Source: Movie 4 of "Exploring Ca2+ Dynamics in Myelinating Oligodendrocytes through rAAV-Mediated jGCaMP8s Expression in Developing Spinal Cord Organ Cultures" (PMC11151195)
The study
The authors build a viral vector (Olig001 capsid) that expresses the calcium sensor jGCaMP8s from the myelin basic protein promoter, and use it to film calcium in myelinating oligodendrocytes in culture and in mouse spinal cord slices.

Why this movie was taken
It is the TTX-treated partner of Movie 3 (untreated). The slice, from an E12.5 C57BL/6J mouse embryo, was infected at day in vitro 7 and filmed at day 14 at room temperature. TTX (1 µM) blocks voltage-gated sodium channels and so action potentials; it was perfused for 20 min before recording. Single greyscale panel, widefield fluorescence, 40× objective; jGCaMP8s is brighter when calcium rises. Methods give a 680 × 680 µm field and 0.5 to 2 s exposures; the paper also quotes sampling of about 0.03 Hz. No clock or scale bar is visible in the two frames seen, and playback timing is not stated. Movies 3 and 4 share one caption and these frames carry no label, so the TTX assignment rests on the numbering.

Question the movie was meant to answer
What do calcium signals in oligodendrocytes and their processes look like at this stage when action potentials are blocked?

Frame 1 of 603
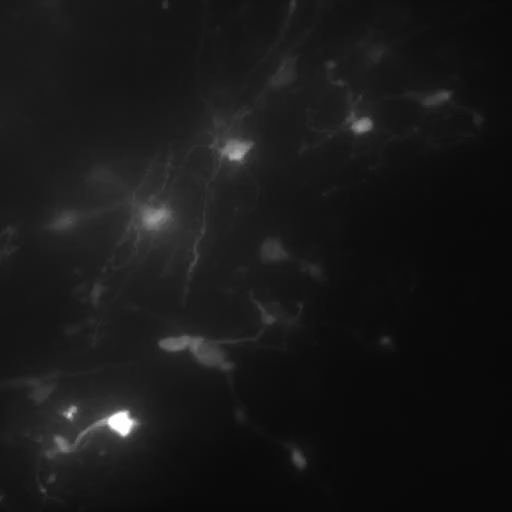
Oligodendrocytes in this cultured spinal cord slice are at the stage of extending processes and probably wrapping axons. They express jGCaMP8s from the myelin basic protein promoter, which favours maturing cells. Several cell bodies bear fine branches, and the two brightest multipolar cells send long, roughly parallel processes out of the soma, as expected if they follow axon tracts, although axons and myelin are unlabelled. Other cells are simpler: a touching pair of elongated bodies with one or two thick, swollen processes may be less mature, stressed or not oligodendrocytes at all.

In other work, oligodendrocyte calcium rises through membrane channels and transmitter receptors and by release from the ER or mitochondria, and these signals can influence sheath growth or retraction. Firing axons drive only some of them. With TTX presumably silencing action potentials, the recording asks which signals persist; vesicles can still be released spontaneously, so neuronal input is not wholly removed.

At the start, most somata and processes give moderate or faint signal, while one cell with a single thick, curved process has a saturated soma. It may hold high calcium, perhaps from damage, or simply express more sensor. One frame cannot separate these, so resting and active cells cannot yet be told apart.

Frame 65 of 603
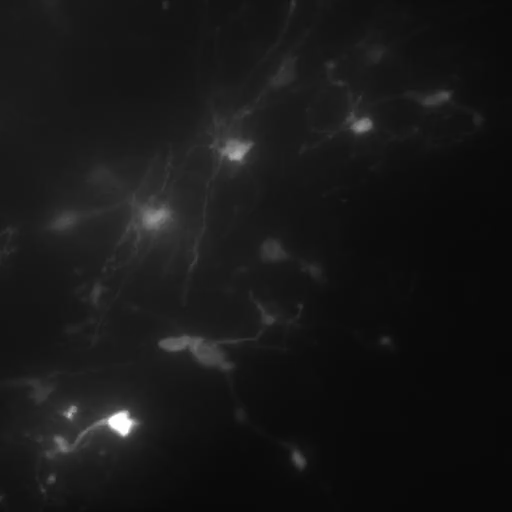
The clearest change is in a process, not a cell body: calcium probably falls along the middle and distal stretches of the long process descending from the upper multipolar oligodendrocyte. The wavy, swollen distal segment starts brightest and loses about 30% of its contrast, mostly between about frames 25 and 60, and the mid-shaft falls by a similar fraction. The distal segment still ends brighter than the shaft, the stretch nearest the soma does not fall, and the soma barely changes. A thin process holds little cytoplasm and has its own channels, pumps and stores, so it can regulate calcium partly independently of the soma. The process may have been recovering from a rise that began before filming. If TTX is present, such a rise would not need axonal spikes. Several fine branches of the small right-hand cell also fade, however, so bleaching or a small focus shift could contribute.

No soma shows a clear transient. The saturated cell stays saturated, which argues against a brief calcium spike and fits sustained high calcium or heavy sensor expression, though clipping hides fluctuations in its core. The paired elongated cells keep their shape, with only slight dimming of one body.

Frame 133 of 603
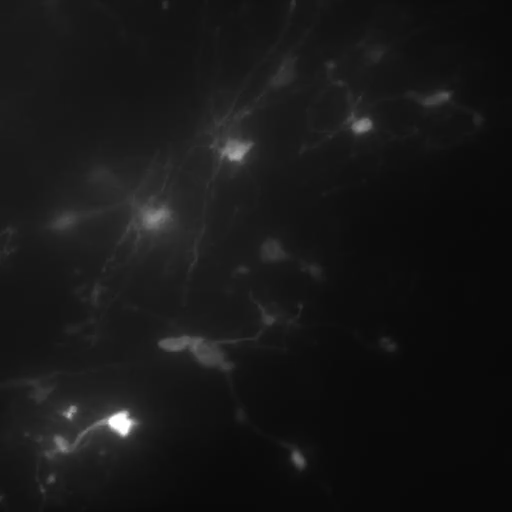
Calcium probably rises in two small compartments while every large soma stays free of transients. The oval swelling at the end of the elongated pair's lower process brightens by about a quarter, in a step near frame 95, and holds the gain while the paired bodies do not brighten. At about the same time a small rounded structure between the upper multipolar cell's descending process and the dim neighbouring soma begins to brighten, and its signal above surroundings roughly triples. The light summed over each structure grows, which focus alone explains poorly. Entry through local channels or release from stores in a small volume could do this; if TTX is present, neither rise would need axonal spikes. The identity of both structures is uncertain.

The upper multipolar cell's descending process goes on losing signal, by roughly another quarter in its distal stretch and mid-shaft, while its soma stays steady. This continues the earlier decline and fits slow recovery from a raised level, though a shift in depth could add to it. Its ascending processes become somewhat easier to follow near their base, which such a shift would also explain.

Farther out, a compact body becomes two-lobed, so it is probably moving or remodelling rather than only changing calcium. The saturated cell remains clipped.

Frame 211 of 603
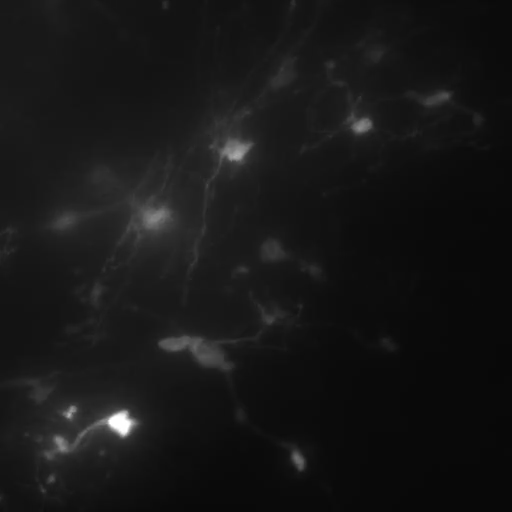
The upper multipolar oligodendrocyte probably raises calcium along its descending process while its soma stays nearly steady. The process is faint for most of the interval, then the stretch nearest the soma roughly doubles its contrast at about frame 190. The mid-shaft follows over the next 20 frames, and the swollen distal stretch gains only slightly. The signal thus strengthens outward from the soma end, whereas the earlier fall was in the middle and distal stretches, so different parts of one process may be regulated separately. Meanwhile the ascending processes fade. Opposite changes in one cell rule out bleaching as the sole cause, though a small focus shift could favour branches at different depths. Fine branches of the smaller cell to its right also become clearer, which keeps focus in play. If TTX is present, a real rise would not need axonal spikes; entry through channels or release from stores could supply it.

The small rounded structure nearby sags and then brightens a second time late in the interval, as a compartment with repeated local calcium rises would. The branched end of the elongated pair's process spreads from a compact knob into a broader, fuzzier shape, possibly membrane remodelling. The former two-lobed body dims and blurs. The saturated cell shows no sharp change.

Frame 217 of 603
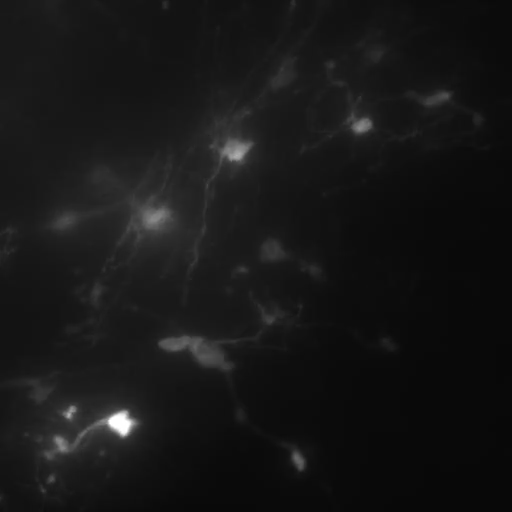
The upper multipolar oligodendrocyte holds the raised signal in its descending process, with at most slight dimming along the shaft, while its soma stays steady. No new transient or wave appears in any cell over these few frames, and the elongated pair, its branched process end and the saturated cell are unchanged.

The persistence says something about the earlier rise. jGCaMP8s releases calcium within a fraction of a second to about a second in other work, so even at the shortest quoted exposure, six frames should outlast the decay of a single brief spike. If calcium did rise, it is probably being held up by continuing slow entry or store release that pumps have not yet offset. A lasting focus shift would look equally stable, so this interval does not separate the two. If TTX is present, any such plateau would not need axonal spikes.

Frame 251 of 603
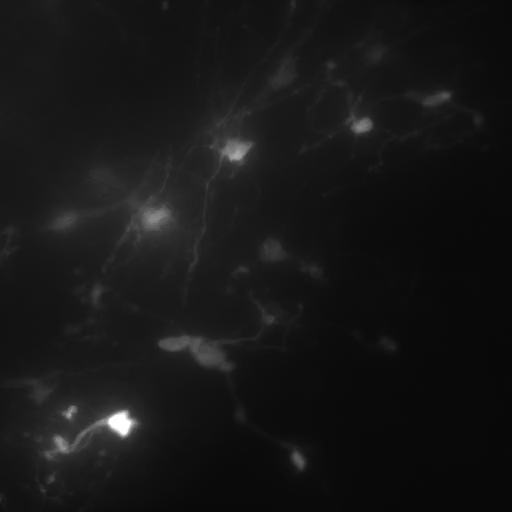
The saturated cell begins to brighten as a whole, the first sign that its calcium may be changing. Its core is clipped, but the clipped area widens by nearly a quarter, its halo brightens, and the swollen end of its thick process gains about 16%. A soma and its process rising together over tens of frames fits slow calcium entry or store release better than a brief spike. A focus shift would mostly redistribute light rather than add it. If TTX is present, this would not need axonal spikes.

The upper multipolar cell's descending process dims by about a quarter near the soma, so the rise seen by frame 211 was only partly held, while its soma stays steady. The small rounded structure holds its second rise and has begun to fall by the end.

Several fine structures also look different at frame 251: the thin arched branch beside the upper soma is clearer, and the branched end of the elongated pair's process is again a compact knob. Much of this appears in a single frame in which the compressed video refreshes the whole picture, so I would not read it as signalling or remodelling; my earlier suggestion of remodelling at that process end now looks weaker.

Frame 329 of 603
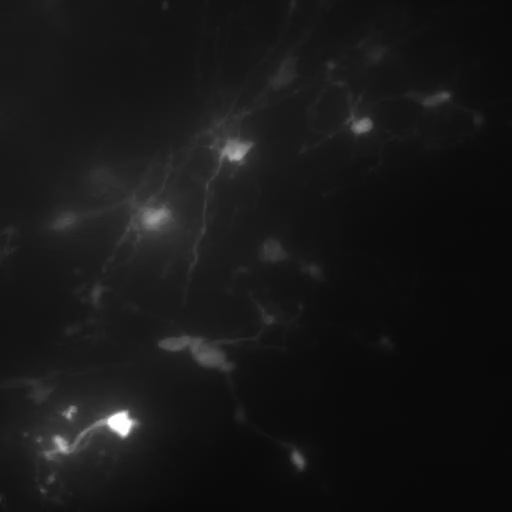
The saturated cell continues its slow rise, and this is the clearest change. The swollen end of its thick process brightens by about a third, the process itself by less, and the clipped area and halo of the soma grow until about frame 290 and then level off. Calcium entering faster than pumps remove it, or released from stores, would raise soma and process together like this. It is unlikely to be brighter illumination, because the small right-hand cell's soma and one of the elongated bodies do not rise with it.

The neighbouring multipolar cell's soma also gains about 8%, and the upper multipolar soma about 5%. The upper cell regains signal in the part of its descending process nearest the soma and in the shaft, in a step near frame 283, while the wavy distal stretch changes little. A modest, lasting calcium rise could do this, but a small depth shift remains possible for so thin a process.

The small rounded structure loses nearly half its excess signal, as a compartment clearing calcium would, while its surroundings stay level. The compact body farther out and some of the small right-hand cell's farther branches fade too.

No soma shows a fast transient. If TTX is present, these slow rises need no axonal spikes.

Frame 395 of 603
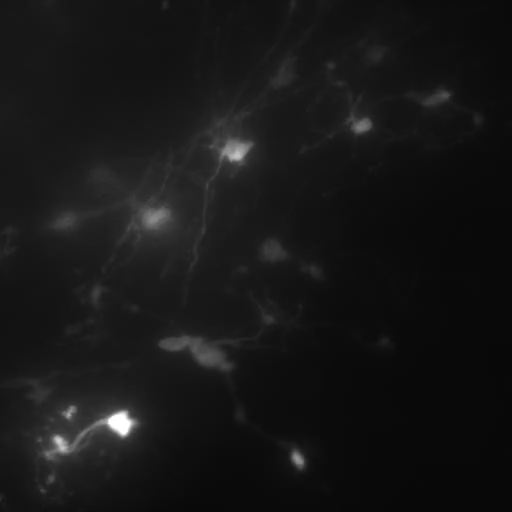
The oval swelling at the end of the elongated pair's lower process gives the main event: its calcium probably rises, with total signal up by about 40% over the interval, most of it in a step between about frames 380 and 395. The swelling keeps nearly the same size, the paired bodies do not rise with it, and the light summed over it increases, so focus alone is a poor explanation. A small ending can load calcium through its own channels or stores without the soma.

A second small compartment also signals. The bead on the faint strand leading toward the elongated pair nearly doubles its signal at about frame 340, then decays part of the way by the end. A quick rise with slower decay is the shape of a local calcium transient.

Somata drift slowly and out of step: the upper multipolar soma gains about 8%, while the neighbouring multipolar soma loses the gain it made by frame 329. The saturated cell's process end brightens a little more, peaks near frame 380 and stays high. Such different timing argues against one shared focus or lamp change. The upper cell's descending process keeps its near-soma signal.

If TTX is present, these rises need no axonal spikes, and no readable soma shows a fast transient.

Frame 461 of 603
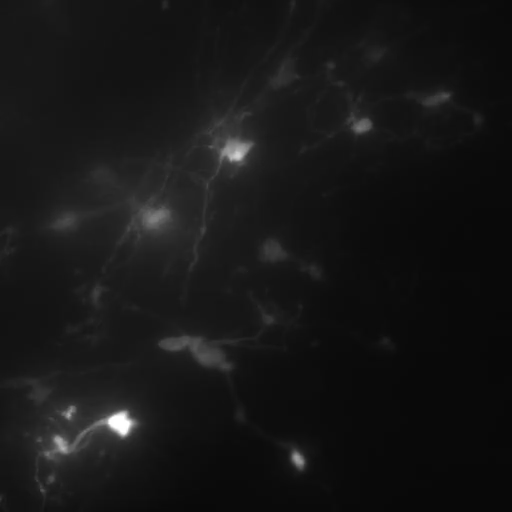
The saturated cell gives up part of its raised signal: the swollen end of its thick process dims by about 20%, and the clipped soma area and halo shrink, as expected if pumps and stores are now clearing calcium. Bleaching may add to it, but cannot explain the rise that came before. Beyond the process, a downward-running fine branch that had looked like separate beads becomes a continuous thread about a third of the way through and stays so. At least some beads therefore probably belong to one intact branch rather than to debris, which weakens, but does not exclude, the damage I suggested at the start. Calcium reaching the branch could reveal it while the thick ending dims; a slight depth change could do the same.

The oval swelling dips and climbs again to end about 10% higher, so its rise is sustained but uneven. The upper multipolar soma brightens by a further 6% and the neighbouring soma dims, again out of step. The bead on the strand leading toward the elongated pair returns to its starting level, completing its transient.

The upper cell's descending process keeps its signal. If TTX is present, slow somatic change persists without spikes, but there is still no fast somatic event.

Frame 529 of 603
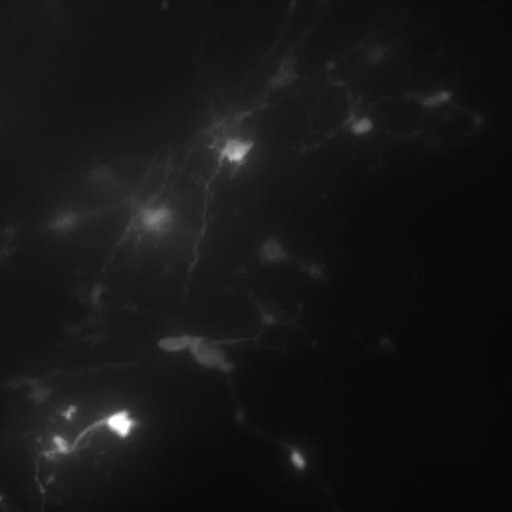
The oval swelling completes a rise and partial fall: its signal climbs by about 9% to a peak near frame 475, then drops by about a fifth by the end, staying well above its level before frame 380. Uneven rises on a raised level fit repeated calcium entry or store release in a small compartment, with pumps catching up between them. The elongated pair's bodies barely change, so the swelling still acts on its own.

The upper multipolar soma stops brightening and slips by a few percent, so its slow rise has peaked. Its descending process keeps most of the signal it regained around frame 329, with some loss near the soma. If each frame is a separate exposure, that is at least 100 seconds, far longer than a single brief calcium spike. A sustained plateau is possible, but resting sensor signal in a process that has stayed in focus explains it more simply.

Fine branches change in both directions across cells: a side branch near the upper soma sharpens, while the saturated cell's thin strand beside its thick process fades. Some of this coincides with a refresh of the compressed video near frame 501, so it is weak evidence for signalling. No soma shows a fast transient.

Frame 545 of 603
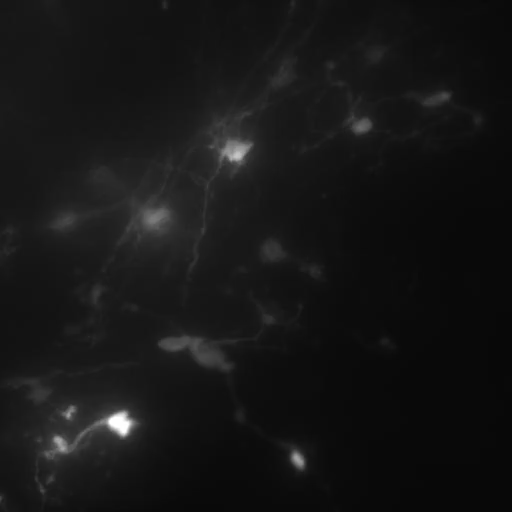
The oval swelling on the elongated pair's lower process brightens again, by nearly a fifth over these few frames, so its calcium probably starts another rise while the paired bodies stay level or dim slightly. After the fall before frame 529, this makes repeated local entry or store release more likely than one slow, steady loading.

The bead on the faint strand leading toward the elongated pair also begins to regain signal late in the interval, its second rise since frame 329. A swelling on a thin process can raise calcium by itself, so recurrence in the same bead supports a local signal, although so faint a structure is also sensitive to focus. The farthest tip of the upper multipolar cell's descending process fades, while its shaft holds steady and the wavy stretch slips slightly.

No large soma brightens and no wave runs along a process. If TTX is present, the activity that remains is in small endings and swellings, without axonal spikes. The saturated cell goes on dimming slowly from its earlier rise.

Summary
Oligodendrocytes extending processes, and probably contacting axons, regulate calcium in the soma and, partly independently, in thin branches. Entry through channels and store release raise it; pumps and stores remove it. Here, jGCaMP8s under the myelin basic protein promoter showed slow, local and out-of-step changes: no soma gave a fast transient and no clear wave ran along a process. Times are frame numbers, because playback timing is unknown.

The oval swelling on the elongated pair's lower process more than doubled its signal, in steps near frames 95 and 380 to 395, with further peaks near 475 and 561. A small rounded structure rose twice (from about 95 and 200) and faded by 460. A bead on a fine strand rose near 340 and again after 540. The saturated cell's process end gained over 80% from about 190 to 380, then declined; its clipped area grew and shrank with it. The upper multipolar soma rose about 20% from 251 to 461, and the neighbouring soma about 12% from 187 to 329.

The upper cell's descending process faded to 133, brightened near the soma at about 190, dimmed by 251 and recovered near 283. Focus and video compression probably explain many fine-branch changes, but not growth in summed light at different times in different cells.

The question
Largely answered for this field. With action potentials presumably blocked, slow and local signals persist in swellings, process ends and some somata, while fast somatic transients are absent.

Movie 3, untreated by its numbering, shows the same field and cells, which supports the pairing. There the small right-hand soma rises by about 45% and falls again, and a pair of bright specks near the saturated cell rises by about 50% and does so again later. Here both only decline. The oval swelling behaves the opposite way: weak there, strong here. This fits loss of some spike-driven signals with others persisting, but one field, differing display scaling, bleaching and elapsed time prevent a firm claim, and the TTX label still rests on movie numbering. In other work, whether firing drives mouse sheath calcium is debated [PMC10767123]. Brief events could be missed, especially at 0.03 Hz.

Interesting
1. The oval swelling rises repeatedly while the paired bodies do not follow. It keeps nearly the same size, so calcium is more likely than focus. It could be a process ending or a separate small cell. I am sure of the brightening, fairly confident of calcium. Test with z-stacks, a calcium-insensitive co-label, and calcium removal or store depletion.

2. The saturated cell brightens and dims as a whole over hundreds of frames, with its fine branch intact at 461. This argues against rapid death and against static heavy expression as the whole story; slow calcium loading on top of high expression fits. Moderate confidence. Test with shorter exposures, a viability dye, and sensor immunostaining alongside mature oligodendrocyte markers.

3. The small right-hand soma falls by about 30% from frame 1 to 545 with no transient, though it has one in Movie 3. One elongated body and the specks fall by about a fifth too, so bleaching probably explains much of the decline; the missing transient is the more telling result. Low confidence that TTX caused it. Test with repeated recordings before TTX, during it and after washout, with untreated time controls.

